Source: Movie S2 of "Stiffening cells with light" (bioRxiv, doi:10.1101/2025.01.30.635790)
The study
The authors use micropipettes, microindentation and atomic force microscopy to ask whether the excitation light used in fluorescence microscopy affects the mechanics and shape changes of living cells loaded with fluorescent probes.

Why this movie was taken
It compares two human primary CD4+ T cells, both loaded with the calcium probe Fluo-4, during activation by a bead. Top panel: no fluorescence excitation. Bottom panel: blue excitation light is turned on during the recording; a star symbol marks when. Images are transmitted light (100x objective), so no Fluo-4 signal is displayed. In each panel a stiff micropipette, moved by a piezo stage under force feedback, holds the cell from the left; a flexible micropipette from below holds a 4.5 µm bead coated with anti-CD3 and anti-CD28 (dark sphere). The cell is pressed on the bead to 200 pN, then the force is set to zero. In these experiments the holding pipette is flicked to mark light onset, and also in no-light controls. Room temperature. Clock in min:s, 00:00 to 02:06; scale bars 5 µm.

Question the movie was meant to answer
How does each T cell's shape change over time after bead contact, and does this differ with and without blue excitation light?

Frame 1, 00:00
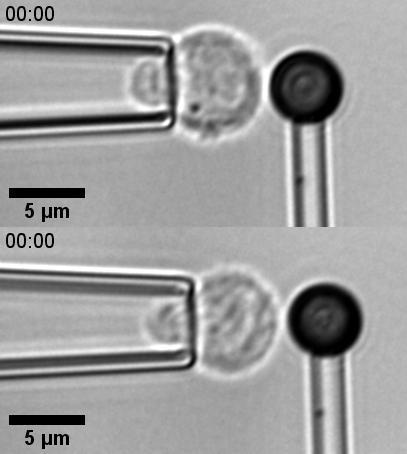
Each panel holds one resting human CD4+ T cell facing an artificial antigen-presenting surface. The bead's anti-CD3 engages the T cell receptor complex and its anti-CD28 supplies co-stimulation. In other work, this triggers Lck and ZAP-70 signalling, PLCγ1 activity and calcium release from the ER followed by entry through Orai channels. Against antibody-coated beads, T cells typically wait about 45 s, push out an actin-dependent protrusion and later pull on the bead; the calcium rise usually follows the start of pushing by tens of seconds (PMC3091878). The experiment asks whether blue light absorbed by Fluo-4 disturbs this sequence, perhaps through reactive oxygen species acting on the membrane, cortex or calcium handling.

Both cells now look unstimulated. Each is nearly spherical outside its pipette, about 7 µm across, with a smooth outline and no protrusion toward the bead, and a narrow gap still separates cell from bead. Suction draws a rounded tongue 2–3 µm into each pipette, while the rest of the cell stays outside, as expected of a tensed actin cortex and intact membrane. No star is shown, so the lower cell is not yet marked as illuminated; the two start in similar states, though they are only one cell per condition.

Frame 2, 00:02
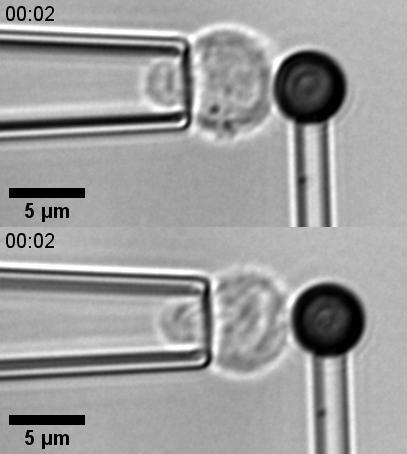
Both T cells have just been brought into contact with their activating beads, so T cell receptors and CD28 on the front membrane can begin to bind the antibodies. Each holding pipette has carried its cell forward by about 1 µm and closed the gap. The beads have shifted about 0.2–0.3 µm in the push direction, showing that the cells now transmit force to the flexible pipettes. The front of each cell is slightly flattened against the bead, most clearly in the upper cell, as expected when a soft but tensed cortex is pressed by a stiffer sphere.

This deformation is probably passive. It arises during the push, and neither cell has sent out a protrusion or wrapped membrane around its bead. The tongues inside the pipettes keep nearly the same length, so the rear cortex holds. Early receptor signalling may be starting but cannot be seen here. No star has appeared, so the cells still share unilluminated conditions.

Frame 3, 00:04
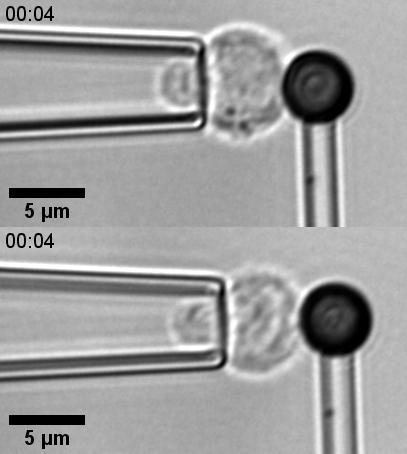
Both T cells are being squeezed harder between holding pipette and bead, and they still respond as passive bodies with a tensed cortex. Each pipette has advanced about another 1 µm, but the beads have moved only about 0.5 µm. The rest is taken up mainly by the cells, whose pipette-to-bead length shortens by roughly 0.4–0.5 µm as the front flattens and dimples against the bead. The further bead displacement means the compressive force is still rising.

The cells shorten by similar amounts, which suggests comparable resting stiffness if the flexible pipettes are alike. The wider contact should bring more T cell receptors and CD28 molecules within reach of the antibodies, so signalling is probably beginning. Neither cell yet extends membrane around its bead, and the tongues in the pipettes are essentially unchanged, so I see no active actin-driven response. No star has appeared, so this remains a pre-illumination comparison.

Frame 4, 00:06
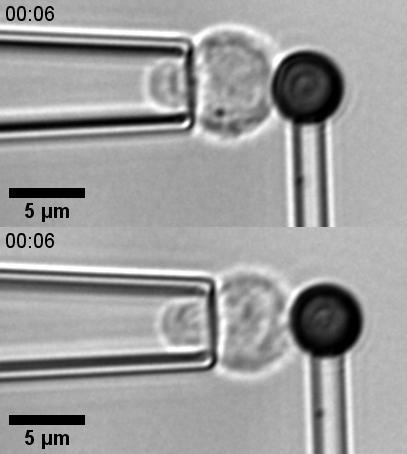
Both T cells have been released from compression and now hold their beads with little or no applied force. Each holding pipette has backed off by about 0.6–0.8 µm and the bead has followed by about 0.7 µm, roughly cancelling its earlier displacement. This fits the flexible pipettes returning to their zero-force position.

The cells have barely regained length, with the pipette-to-bead distance within about 0.1 µm of its compressed value, and their fronts remain pressed around the beads. A purely elastic cortex should have sprung back, so either the cytoplasm and cortex recover slowly or adhesion now maintains the contact, probably through antibody-bound T cell receptors and CD28. The movie cannot separate these.

Neither cell has pushed membrane around its bead, and the tongues in the pipettes are unchanged. Both cells are therefore still before any visible active response, and with no star shown they remain comparable. From here, the cells' own activity should cause most further bead movement.

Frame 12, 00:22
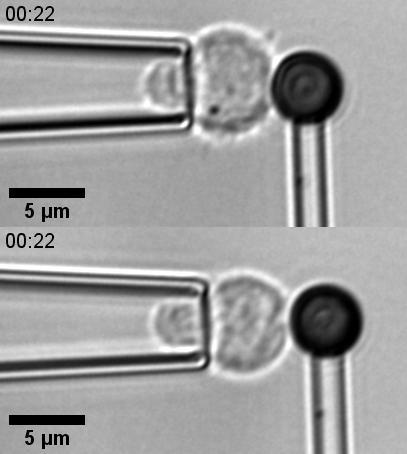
The two T cells begin to diverge, still with no star marking illumination, so this is probably cell-to-cell variability. The lower cell gradually lengthens by about 0.4 µm between pipette and bead. Its bead stays put while the force-controlled holding pipette backs off, and its tongue keeps its length, so the body is not simply being drawn into the pipette. The amount roughly matches the length lost in compression, as viscoelastic recovery of cortex and cytoplasm would give. The pace, however, stays near 0.025 µm/s instead of slowing as passive recovery should, so an early active push on the bead may already contribute.

The upper cell barely lengthens, but a tiny projection appears beside its contact by about 00:14 and persists, and its outline becomes slightly rougher. This may be the first local actin-driven response to receptor engagement, probably a filopodium or small ruffle, though its weak contrast leaves that uncertain. Neither cell wraps membrane around its bead, so any signalling has not yet produced large-scale spreading.

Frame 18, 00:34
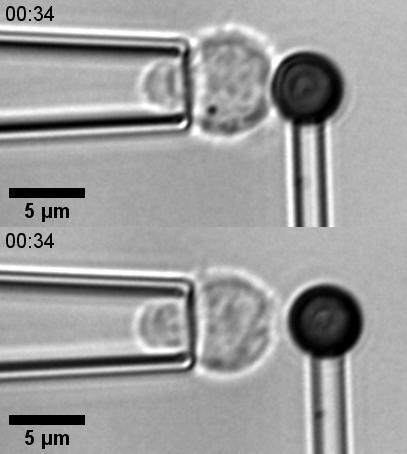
The lower T cell is probably now pushing its bead away with a thin protrusion that transmitted light barely resolves. Its holding pipette backs off by about 0.9 µm in 12 s, speeding up to about 0.09 µm/s, while the bead hardly moves. The cell body and pipette tongue keep their lengths, so the added distance appears as a pale gap between body and bead, and small points form at the edge of the cell front. A zero-force feedback would retreat this way if actin polymerisation, perhaps Arp2/3-driven, extended the membrane. The total now exceeds the length lost in compression and the retreat accelerates, so passive recovery cannot explain it. Detachment with force-baseline drift remains possible, because no clear bridge is visible.

The upper T cell stays pressed on its bead, with only about 0.1 µm of pipette retreat. Its outline grows more ruffled and the small projection fades, suggesting local membrane activity without a net push. No star is shown, so the difference cannot yet be attributed to light.

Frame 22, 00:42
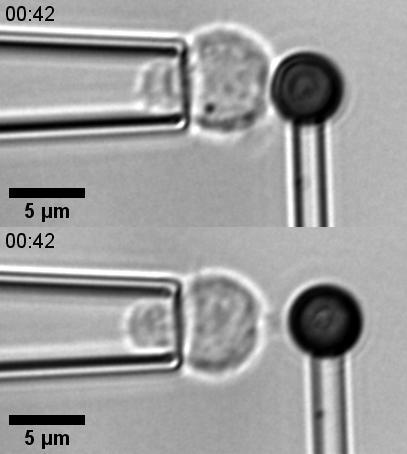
The lower T cell keeps extending material toward its bead, and a faint grey bridge now shows in the gap. This favours the thin-protrusion explanation over detachment, though it is too weak to settle its shape. The pipette backs off steadily by about 0.85 µm in 8 s, somewhat faster than before, while the bead stays still; the gap widens from about 1.1 to 2.0 µm and the body and tongue keep their lengths. A passive membrane tether would pull the bead inward and make zero-force feedback bring the cell closer, so the retreat fits an actin-driven push better. In other work, T cells push anti-CD3 beads at about 0.12 µm/s and blocking actin polymerisation abolishes the push (PMC3091878), so the pace here, about 0.1 µm/s, is in the expected range.

The upper T cell remains against its bead, with only 0.1–0.2 µm of retreat. Its outline becomes smoother as its tongue becomes less evenly rounded, suggesting cortical or membrane rearrangement. A very faint contour beside the contact may be a thin sheet. No star is shown, so light still cannot explain the lower cell's lead.

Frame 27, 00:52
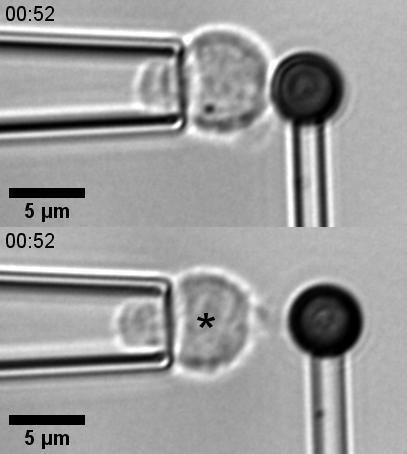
The lower T cell stops extending, and its whole interior falls still, just as blue excitation begins. Its pipette backs off at about 0.11 µm/s until 00:46, at about 0.07 µm/s over the 2 s in which the star appears (00:48), and not at all after 00:50. In total it retreats about 0.6 µm with the bead still, so the gap reaches about 2.6 µm. The cytoplasmic texture, which had been shifting, also stops changing at about the same time, so the arrest is not confined to the contact. Light-excited Fluo-4 could do this by disturbing actin or the cytoplasm within seconds, although growth alone can also plateau naturally. The bridge is now a distinct grey projection from the cell front, which strengthens the protrusion reading, although its far end and link to the bead remain unresolved. The cell's lead clearly predates illumination.

The upper, unilluminated cell stays on its bead but may be starting to push: its pipette retreats about 0.25 µm, and a dark cytoplasmic granule and the tongue move back with it while the cell front stays on the bead, so the body lengthens slightly. The faint contour beside its contact persists, compatible with a thin sheet.

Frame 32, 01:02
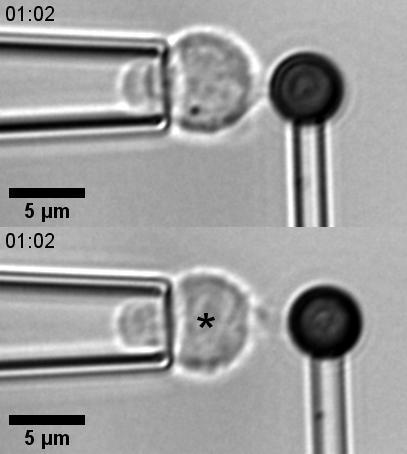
The unilluminated upper T cell now starts its own push against the bead, while the illuminated lower cell stays arrested. The upper cell's pipette retreats about 1 µm in 10 s, speeding up from about 0.07 to 0.13 µm/s, with the bead nearly still. The granule and pipette tongue move back together with it, so the distance opens at the contact, where a pale, tapering bridge links the cell front to the bead. This resembles the lower cell's earlier growth in form and rate but begins some 30 s later, about 50 s after contact. Delays vary between cells, with a mean of 45 s for anti-CD3 beads in other work (PMC3091878). The visible bridge argues against simple detachment.

The lower cell's pipette and body have not measurably moved, and its grey projection neither lengthens nor retracts. Its cytoplasmic texture is also frozen, whereas the upper cell's keeps changing, so more than protrusion growth has stopped. This fits light-excited Fluo-4 immobilising the cell better than a plateau limited to the protrusion, though it is one cell. Its smooth outline without blebs argues against gross membrane damage. How far the upper cell extends will be the useful comparison.

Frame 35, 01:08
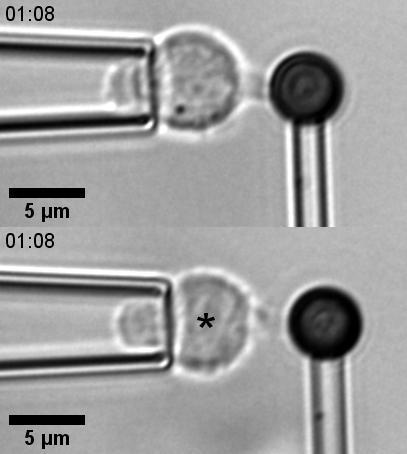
The unilluminated upper T cell is still driving a protrusion against its bead, slightly faster than before. Its pipette retreats about 0.9 µm in 6 s, or 0.15 µm/s, while the bead stays still. The pipette tongue, cell body and a dark cytoplasmic granule all move back together, so the growth is confined to the contact, as expected if receptor signalling focuses actin polymerisation there. The bridge now looks like a grey column with distinct edges, roughly 1.5–2 µm wide, joining cell front and bead. That width suits a broad actin-filled protrusion better than a thin membrane tether.

The illuminated lower cell remains arrested, its projection neither growing nor retracting. The upper cell's gap is now about 2 µm, close to the roughly 2.5 µm at which the lower cell stopped. Growth well past that length would weaken the idea of a common natural plateau, though one cell per condition cannot prove a light effect.

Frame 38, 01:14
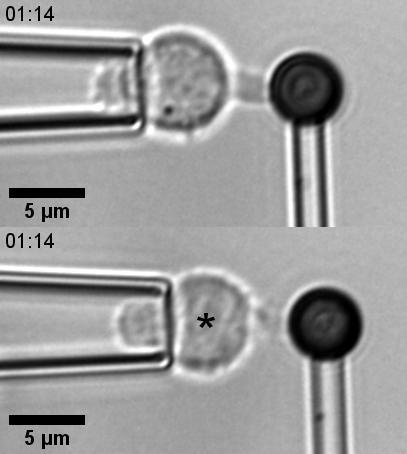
The unilluminated upper T cell keeps building its protrusion and has now passed the length at which the lower cell stopped. Its pipette retreats steadily by about 0.8 µm in 6 s (roughly 0.13 µm/s) with the bead still, so the gap reaches about 2.9 µm, against about 2.6 µm for the lower cell. The protrusion is a straight-sided column about 2 µm wide that flares into the cell front, which suggests a supporting actin network rather than a pulled tether.

The body does not visibly shrink. A column this size would need only about 5% of the cell's volume, and its extra membrane probably comes from surface folds and microvilli.

The illuminated lower cell remains arrested, its narrower projection unchanged. The upper cell's continued growth begins to weaken the idea of a shared natural plateau, although the lead is still small and these cells could simply differ in final length.

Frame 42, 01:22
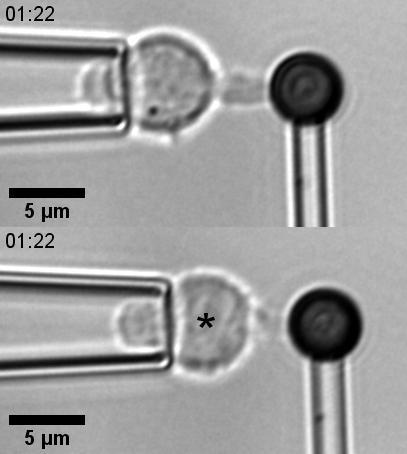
The unilluminated upper T cell keeps driving its protrusion at nearly the same pace, so the actin machinery at the contact is still being fed, probably by continuing T cell receptor and CD28 signalling. Its pipette retreats about 1 µm in 8 s (0.13 µm/s) while the bead stays still, and the column reaches about 3.9 µm. Its width holds near 2 µm, although the base is now paler and the cell front tapers slightly toward it, perhaps as cortex and membrane are drawn into the column. Body and tongue keep their lengths. On its flank, a small spike seen earlier persists beside a slightly more angular outline, suggesting minor local membrane activity.

The illuminated lower cell remains arrested, some 34 s after light onset. The upper cell's protrusion is now about 1.5 times as long, which further weakens the idea of a shared natural plateau and better fits a light effect, though differences between single cells remain possible.

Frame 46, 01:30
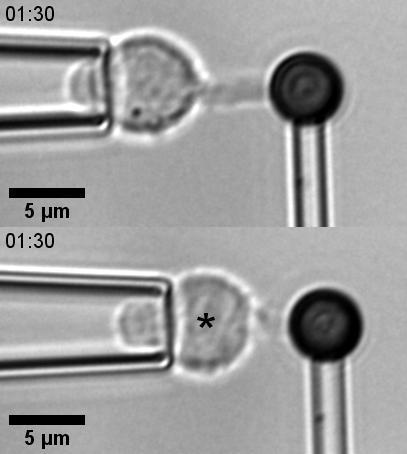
The unilluminated upper T cell keeps lengthening its protrusion at an undiminished pace, and the cell body is now being drawn into its shape. The holding pipette retreats about 1.1–1.2 µm in 8 s (roughly 0.14 µm/s) with the bead still, and the column reaches about 4.6 µm. The cell front sharpens from a rounded cap into a cone, and the column narrows to about 1 µm where they join, remaining about 2 µm wide near the bead. The pipette tongue shortens by roughly 0.3 µm, so a little material shifts forward out of the pipette. Cortex and membrane are probably feeding the column, although rising myosin-driven tension could also shorten the tongue. The flank spike fades by about 01:26, which may reflect its membrane being smoothed out.

The illuminated lower cell is unchanged 42 s after light onset, with neither growth nor retraction. The upper column is now approaching twice its length, which strengthens the contrast but remains one cell against one.

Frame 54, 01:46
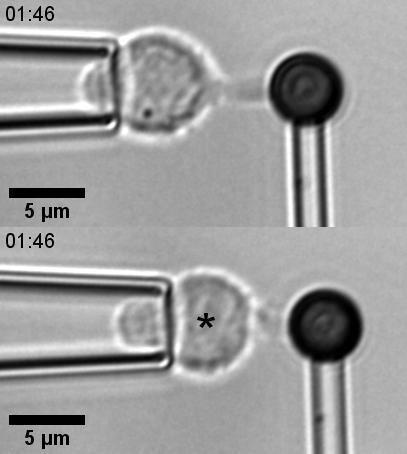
The unilluminated upper T cell stops pushing and begins to pull. Its holding pipette retreats only about 0.3–0.4 µm more, nearly all by 01:34, and hardly moves until about 01:40, so the column tops out near 5 µm. By 01:46 the pipette has advanced about 0.9 µm from its furthest point with the bead still, as zero-force feedback should do when the cell draws the bead in; the intact link during this reversal supports adhesion.

The column's base pinches during the pause. The cell front then spreads forward over it as a cone, while oblique folds appear on the flank and the pipette tongue shortens by about 0.3 µm. The column falls to roughly 3.2 µm, partly because the body moves into it. Myosin II contraction with slowing actin assembly probably drives this; in other work, T cells also push on anti-CD3 beads, then pull (PMC3091878).

The illuminated lower cell neither grows nor pulls 58 s after light onset. The upper cell also paused naturally, but only for several seconds and at about twice the length, so the lower cell's long arrest still stands out.

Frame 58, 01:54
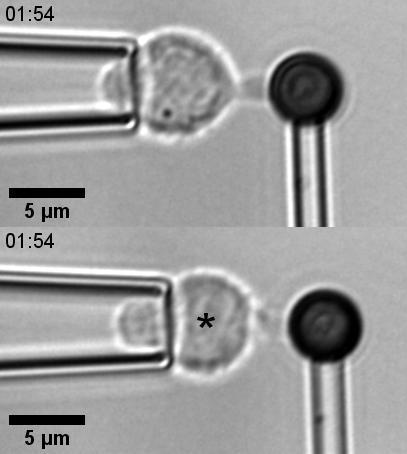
The unilluminated upper T cell is now in a sustained pulling phase, reeling itself and the bead together by shortening its protrusion. Its pipette advances fairly steadily by about 1.2–1.3 µm in 8 s (about 0.15 µm/s), while the zero-force feedback leaves the bead still. The granule and pipette tongue advance by the same distance and the conical body keeps its length. The loss is therefore now in the column itself, which falls from about 3.2 to 2.1 µm, rather than the cell front spreading over it as in the previous interval.

The column stays broad at the bead and narrow at the cell, suggesting that adhesion holds at the far end while material is withdrawn at the base. Myosin II contraction, retrograde actin flow and net disassembly could all contribute. Retraction runs about as fast as growth did, so this contact remains mechanically dynamic.

The illuminated lower cell remains arrested 66 s after light onset. It has not resumed pushing. Its lack of a pull is weaker evidence, because in other work T cells on anti-CD3 beads began pulling on average about three minutes after contact (PMC3091878), later than this point.

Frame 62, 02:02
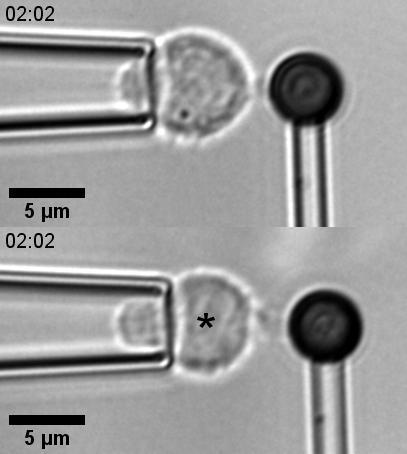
The unilluminated upper T cell keeps pulling itself and the bead together and has now taken back most of its protrusion. Its pipette advances about 1.1 µm in 8 s (about 0.14 µm/s), fairly steadily, while the bead stays still. The column halves from about 2.1 to 1.0 µm. Tongue, granule and cell front move forward together, so the shortening again lies in the column.

The cell front now loses its cone and rounds into a dome, while small bumps persist on the flank near the pipette. Column membrane and actin are probably being reabsorbed into the body as cortical tension rounds the front. The stub still joins cell and bead, so the receptor-bead link appears to hold through almost the whole retraction.

The illuminated lower cell remains arrested 74 s after light onset, its narrow projection and smooth outline unchanged. The upper cell has grown, paused and nearly retracted in that time, so a slow normal cycle looks less likely, though still on one cell each.

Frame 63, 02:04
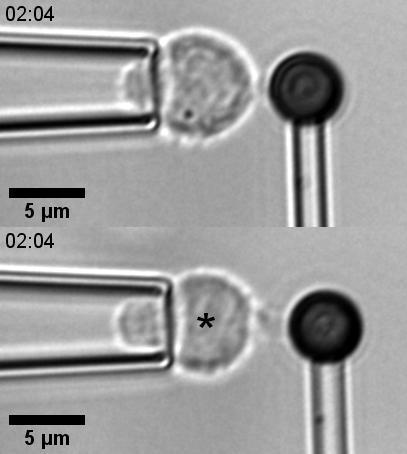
The unilluminated upper T cell keeps reeling in the last of its protrusion without slowing. Its pipette advances another 0.3 µm or so in 2 s (about 0.15 µm/s) while the bead stays still. Pipette tongue, granule and cell front all advance together, so the remaining stub takes up the shortening, falling from about 1.0 to 0.7 µm. Steady withdrawal to this length suggests that contraction or actin disassembly at the contact is still active and that the receptor-bead link still holds, although the stub is now too short and too close to the bright cell edge to resolve clearly. The front stays a rounded dome and the small flank bumps persist, so the body itself is not visibly reshaping.

The illuminated lower cell is unchanged 76 s after light onset, its narrow projection neither growing nor retracting. The contrast therefore continues without adding a new kind of evidence.

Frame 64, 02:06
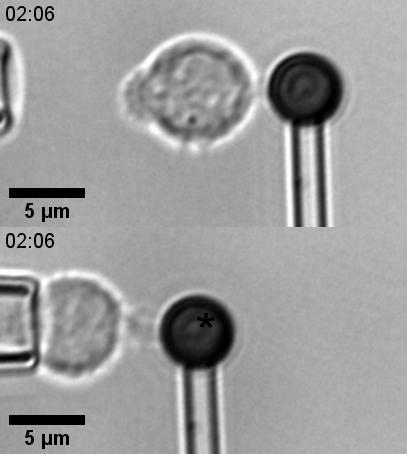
The final pipette withdrawal shows that the lower cell's protrusion is a real mechanical link. The illuminated lower cell stays in its pipette and tows its bead about 8.4 µm as the pipette retreats about 8.8 µm. Its projection therefore bears load, and detachment does not explain the arrest. The link itself shows no measurable stretch; the missing 0.3–0.4 µm appears as the cell body drawn slightly out of its pipette. A link this stiff probably contains actin, perhaps locked in place. If the bead's travel reflects bending of its flexible pipette, the initial 200 pN compression, which moved the bead about 0.7 µm, implies a load of about two nanonewtons.

The holding pipette also leaves the unilluminated upper cell, withdrawing about 10 µm. That cell comes out of it and stays beside its bead, which moves less than 0.1 µm. The contact persists but is hardly loaded, so this says little about its strength; whether suction was released first cannot be seen. The cell's former tongue remains as a rear bud, suggesting that cortex and cytoplasm relax slowly after release.

Illumination therefore coincided with the end of pushing and of internal movement, not with loss of adhesion, but one cell per condition leaves causation unproven.

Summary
Each CD4+ T cell meets a bead whose anti-CD3 and anti-CD28 engage the T cell receptor and CD28. In other work T cells on anti-CD3 beads wait about 45 s, push at 0.12 µm/s by actin polymerisation, then pull (PMC3091878). During the push of cell onto bead (00:02–00:06) both cells dent passively.

The lower cell then probably sends out a thin actin-driven protrusion, clearly by 00:34 and at about 0.1 µm/s. Zero-force feedback backs the cell away while the bead stays still. Within seconds of light onset (00:48) growth stops and the cell's interior also falls still; a protrusion of about 2.5 µm stays unchanged until 02:04.

The unilluminated upper cell starts later, at about 00:52, and grows a column roughly 2 µm wide at up to 0.15 µm/s, reaching about 5 µm near 01:36. It pauses for several seconds, then pulls at a similar speed, probably through myosin II contraction and actin disassembly, until about 0.7 µm remains at 02:04.

When the pipettes withdraw at 02:06, the upper cell comes free and stays beside its bead, while the lower cell tows its bead.

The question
The movie answers partly. It shows clearly how each shape changes: the upper cell pushes, pauses and pulls (00:52–02:04), while the lower cell pushes before illumination and then freezes (from about 00:50). The 01:08 and 01:46 frames show the contrast best. The timing of the stall, the simultaneous freezing of the interior and the upper cell's doubled length favour an effect of blue light on the loaded cell. The missing pull counts for less, because pulling began on average three minutes after contact in other work (PMC3091878).

The movie cannot prove causation. There is one cell per condition, the cells differed before 00:48, and some unperturbed T cells stop or stall early by themselves (PMC3091878). Nor can it separate light alone from light-excited Fluo-4, or identify a mechanism.

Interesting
1. The arrested protrusion still bears load: at 02:06 it tows the bead about 8.4 µm with no measurable stretch, perhaps under about 2 nN. Its actin may be locked or crosslinked rather than lost. Movie S1 of the same paper fits this: a Fluo-4-loaded T cell rounds up after being pressed in the dark, but stays flattened when light comes on during pressing. The link is certain, its composition is not. Latrunculin added after arrest, calibrated pulls and phalloidin staining would test this.

2. The illuminated cell's interior freezes too: its cytoplasmic texture shifts before light, stops changing within seconds of onset and stays nearly identical to 02:04, whereas the upper cell's keeps changing. Arrest may be cell-wide, through oxidative damage, ATP loss or calcium overload. I am fairly sure of the observation, not the cause. Granule tracking across light onset, with oxygen scavengers, dye-free cells and light-only controls, would help.

3. The upper column narrows at its base before and during retraction while staying broad at the bead, suggesting stable adhesion and withdrawal at the cell end. I am fairly sure of the shape, less of the mechanism. CK-666, ROCK inhibition or a photostable blebbistatin derivative (PMC4886532), imaged without excitation, could separate assembly from contraction.

